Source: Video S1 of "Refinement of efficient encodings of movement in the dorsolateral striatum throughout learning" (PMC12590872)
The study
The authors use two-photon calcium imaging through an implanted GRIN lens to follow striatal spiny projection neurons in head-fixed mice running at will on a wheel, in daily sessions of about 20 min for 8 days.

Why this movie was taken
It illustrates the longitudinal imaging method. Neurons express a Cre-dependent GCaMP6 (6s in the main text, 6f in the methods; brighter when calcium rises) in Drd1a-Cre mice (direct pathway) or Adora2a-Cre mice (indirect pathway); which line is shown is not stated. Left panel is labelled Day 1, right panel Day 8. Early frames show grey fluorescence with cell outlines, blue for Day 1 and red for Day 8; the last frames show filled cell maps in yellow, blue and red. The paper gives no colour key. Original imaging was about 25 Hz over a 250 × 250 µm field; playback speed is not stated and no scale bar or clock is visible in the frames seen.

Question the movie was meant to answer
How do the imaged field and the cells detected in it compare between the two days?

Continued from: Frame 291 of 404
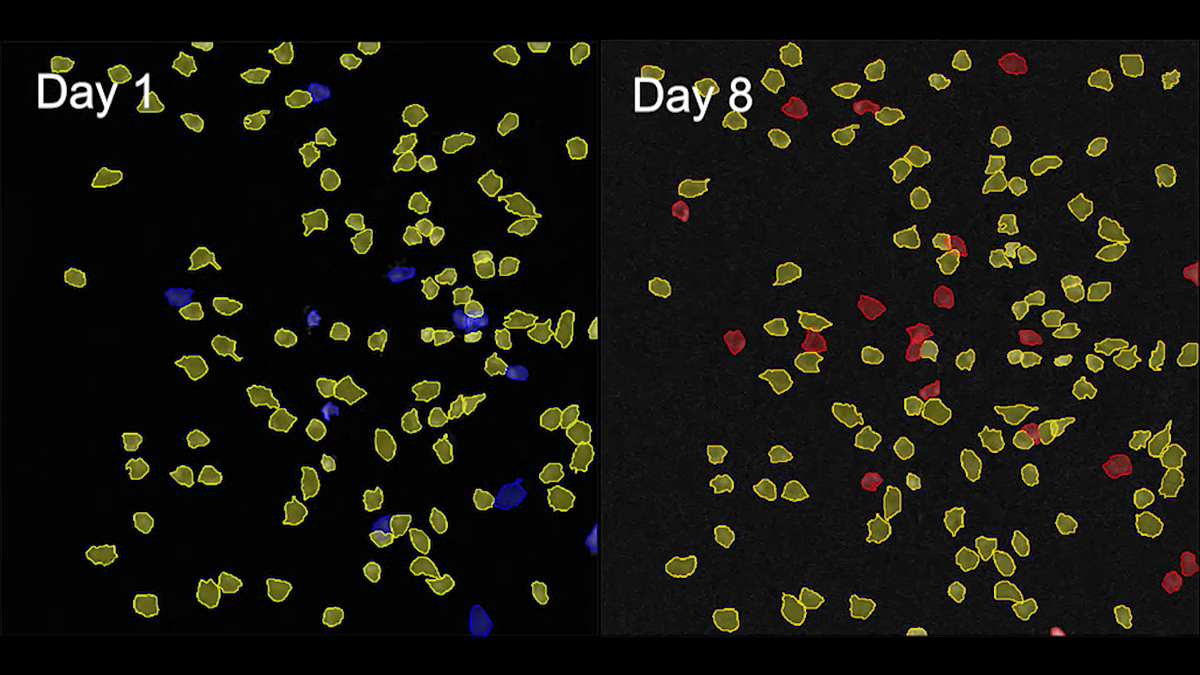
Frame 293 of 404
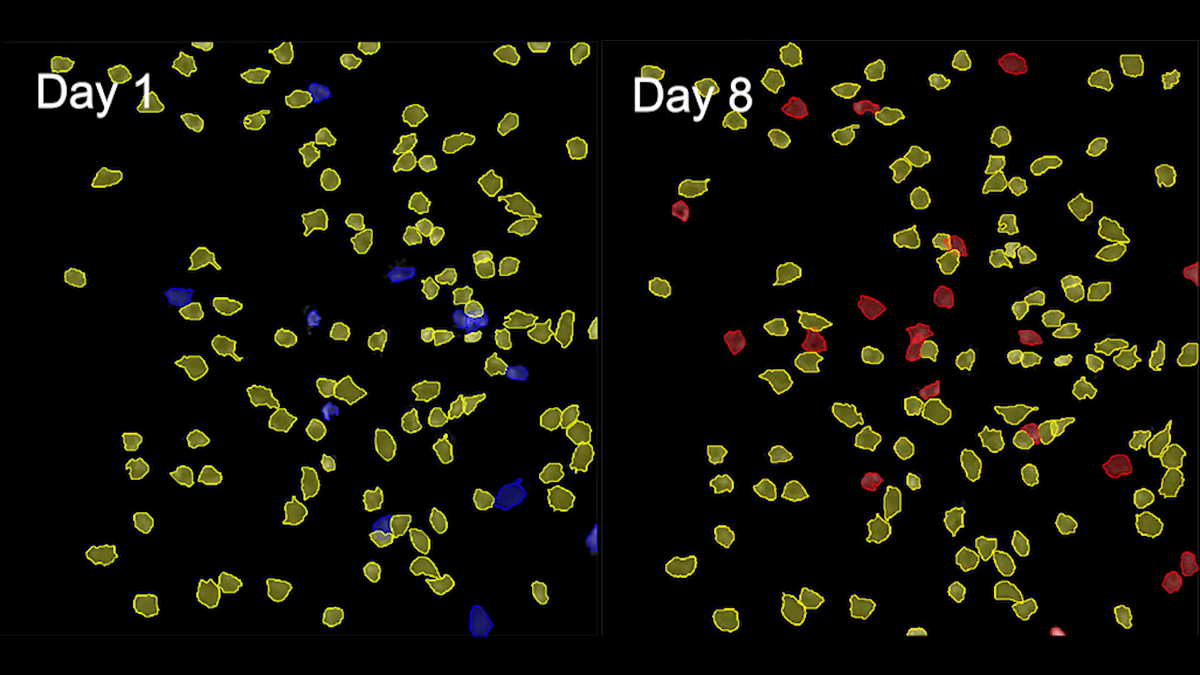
No neuronal activity can be read over this interval: the last live signal fades from Day 8, leaving only the cell maps, whose classes do not change.

The maps show spiny neurons keeping their relative positions across the week, as expected for mature neurons, whose somata do not migrate. One common displacement of about 10 µm with a turn of under two degrees brings 99 of about 102 shared Day 8 neurons onto Day 1 neurons, typically within 1 µm, less than a tenth of a soma. The lens view therefore probably shifted and turned slightly while the tissue held its arrangement.

Unmatched neurons are scattered among matched ones on both days, and most lie well inside the field. Margin clipping, which I stressed earlier, can therefore explain only a minority. Several press against or overlap matched somata, as expected if neurons at slightly different depths project onto each other, so a small focus change or a different split of mixed signals could reveal one and hide another. Other unmatched cells stand alone and may simply have fired too little to be detected in one session.

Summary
Spiny projection neurons stay mostly quiet and fire brief, sparse bursts, probably when enough cortical and thalamic inputs converge. The movie shows no clock, so frames serve as times. From frames 1 to about 290, activity passes between scattered neurons on both days; about three are lit at any moment on each. Sometimes a small group starts together (Day 1, frame 76: about ten lit), never the whole population. Strong bursts fill the soma and a radiating arbor with calcium (Day 8, frame 164; both days, frame 254); weaker ones light the soma alone. Dendrites usually fade before somata, probably because thin branches clear calcium faster. The central neuron falls silent and later fires again on both days, so darkness meant a pause below a subtracted average, not loss. From about frame 246 the cell maps blend in, and from frame 293 to the end only the unchanging maps remain.

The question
The two days show the same tissue, and most detected neurons reappear. About 100 carry the shared marking on each day; 13 Day 1 and 20 Day 8 neurons do not. After a common shift of about 10 µm and a turn of under two degrees, 99 shared Day 8 neurons fall on Day 1 neurons, typically within 1 µm; deliberately displaced maps match about six. Identity gains independent support: matched cells share dendrite courses (the central cell's rightward branch, Day 8 frames 160 and 239, Day 1 frame 201) and speed of calcium decay, with slow cells slow on both days (rank correlation about 0.9 in 21 pairs; the lower-edge neuron, Day 1 frame 53, Day 8 frame 40). More active cells on one day tend to be more active on the other (about 0.4). The marking key is still my inference. Short, unsynchronized excerpts cannot show whether activity changed with days.

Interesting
1. Two lower neurons, about 40 µm apart, fire together in every readable burst: frames 49, 127, 219 and 280 on Day 8, and 214 on Day 1. Shared cortical or thalamic input that lasts across days is likely; co-activity is known to be greater among nearby spiny neurons, and shared excitation is its likely source [PMC12844889]. Confidence is moderate, because the bursts are few. Test whether their correlation over full sessions exceeds time-shuffled controls and tracks wheel movement, after removing neuropil signal.

2. Dendrites sometimes light before the soma (frames 107, 201, 214, 219, 266 and 280). The clear cases are in the central cell and the lower pair, whose somata rise and decay unusually slowly; fast cells fill soma and branches in one step. Calcium entry scales with membrane and dilution with volume, so thin branches should show larger transients [PMC4107854]; slow buffering in these somata could add to this, and local dendritic depolarization remains possible. The order is secure, its cause uncertain. Test with faster imaging of raw fluorescence, or dendritic imaging with somatic recording in slices.

3. Unmatched neurons have more than one probable origin. At one Day 8-only position beside the round cell, an unoutlined Day 1 body with processes lights at frames 155 and 156, so a neuron was probably there but undetected. Another Day 8-only cell fires one of the strongest bursts (frame 99), yet its Day 1 position shows nothing above background; it may have been silent or out of focus. Neither requires new recruitment. Test with an activity-independent red nuclear label and image stacks on both days.

